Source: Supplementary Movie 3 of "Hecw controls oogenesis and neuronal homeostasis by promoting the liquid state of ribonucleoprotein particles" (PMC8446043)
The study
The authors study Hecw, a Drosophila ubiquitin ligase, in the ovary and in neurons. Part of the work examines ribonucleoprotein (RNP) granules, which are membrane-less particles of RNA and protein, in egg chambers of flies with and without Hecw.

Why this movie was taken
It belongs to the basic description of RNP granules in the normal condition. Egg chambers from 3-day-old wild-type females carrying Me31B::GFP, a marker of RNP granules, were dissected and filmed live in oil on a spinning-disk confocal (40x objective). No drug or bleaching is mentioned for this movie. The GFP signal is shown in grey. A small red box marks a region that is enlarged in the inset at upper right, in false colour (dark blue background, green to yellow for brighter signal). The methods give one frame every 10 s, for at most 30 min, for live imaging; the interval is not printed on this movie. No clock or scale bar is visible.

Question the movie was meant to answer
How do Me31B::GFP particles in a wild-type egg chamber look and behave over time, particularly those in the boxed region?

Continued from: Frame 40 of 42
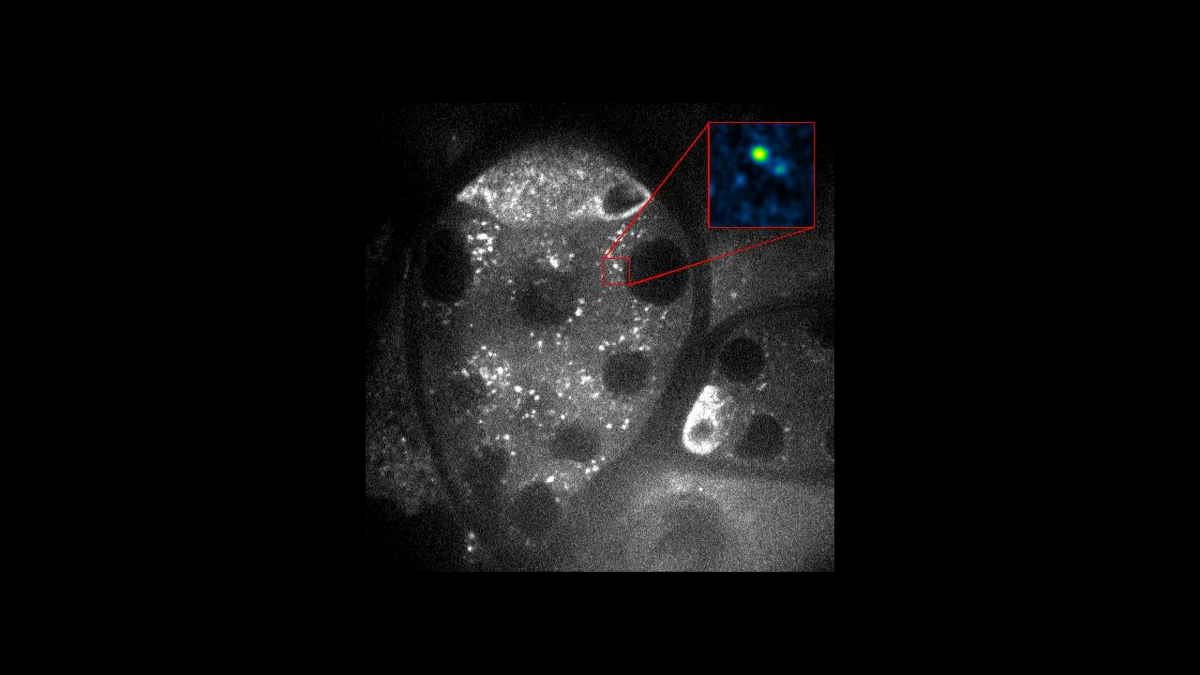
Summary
Nurse cells supply the oocyte with mRNA and protein, and in other work Me31B condenses with silenced mRNAs into RNP granules. Here Me31B is both diffuse and granular in nurse cells and enriched in the oocyte. Throughout the movie, granules rearrange beside nurse-cell nuclei while the nuclei and oocyte margin stay nearly in place, so the motion is local.

The file's 42 frames hold only ten different images, each repeated four or five times. At one image per 10 s the movie therefore covers about 90 s; the granule pattern changes from image to image about as much as in one frame step of the authors' longer wild-type movie, which fits. Two boxed granules begin well separated, approach until 30 s (frame 14), draw apart slightly by 40 s (frame 19) and close up again by 50 s (frame 23). They form a dumbbell at 60 s (frame 27) and appear as one round, brighter body at 70 s (frame 31), which lasts to the last image at 90 s (frame 40). This fits liquid-like coalescence driven by surface tension. The back-and-forth approach, in steps below one diameter, suggests jostling in stirred, crowded cytoplasm, perhaps with a loose tether, rather than steady delivery to the oocyte; brief motor steps between images cannot be excluded.

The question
The movie largely answers the question for one pair. Wild-type Me31B particles are compact, mostly round and varied in size, as frame 1 shows, and later images show them moving within nurse cells. The boxed pair meets and probably fuses, as the authors' caption also states: frames 1, 10 and 23 show two bodies, frame 27 a dumbbell, and frames 31, 36 and 40 one round body with a brighter core. Its signal, at roughly one and a half times that of either lobe, argues against one granule simply leaving focus. Its round outline in three images makes stacking in depth unlikely, though 20 s in one focal plane cannot exclude it. The faint neighbour seen afterwards can be followed from before the merger, so it is probably neither a fragment nor the old partner. One event near the resolution limit supports liquid-like behaviour without showing how common fusion is or whether contents mix. In mature oocytes, Me31B bodies also fuse, but slowly, as viscous, arrested condensates (PMC8555633), so the state may depend on stage. The movie says nothing about Hecw without mutant chambers.

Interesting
First, the pair stays close through approach and retreat before merging. Weak adhesion, shared endoplasmic reticulum or cytoskeleton, or a cytoplasmic pocket could hold it. I am moderately sure of the behaviour but unsure of the cause. Fast volumetric tracking with microtubule, actin and ER markers, then depolymerising drugs, would test this.

Second, the nurse cells carry large discrete granules, whereas the oocyte shows a finer, denser Me31B texture, strongest in its two anterior corners and around its nucleus. Granules may be remodelled on entry, as reported for sponge bodies (PMC7733668), or Me31B may accumulate with localised mRNAs. The pattern is clear; its meaning is a guess. Photoconverting nurse-cell Me31B and imaging single mRNAs would help.

Third, the younger neighbour's small oocyte is much brighter than the older oocyte. Early delivery followed by dilution during growth could explain this, though depth may contribute. I am fairly sure of the contrast, less of the trend. Measuring total and concentrated Me31B in z-stacks of staged chambers would test it.

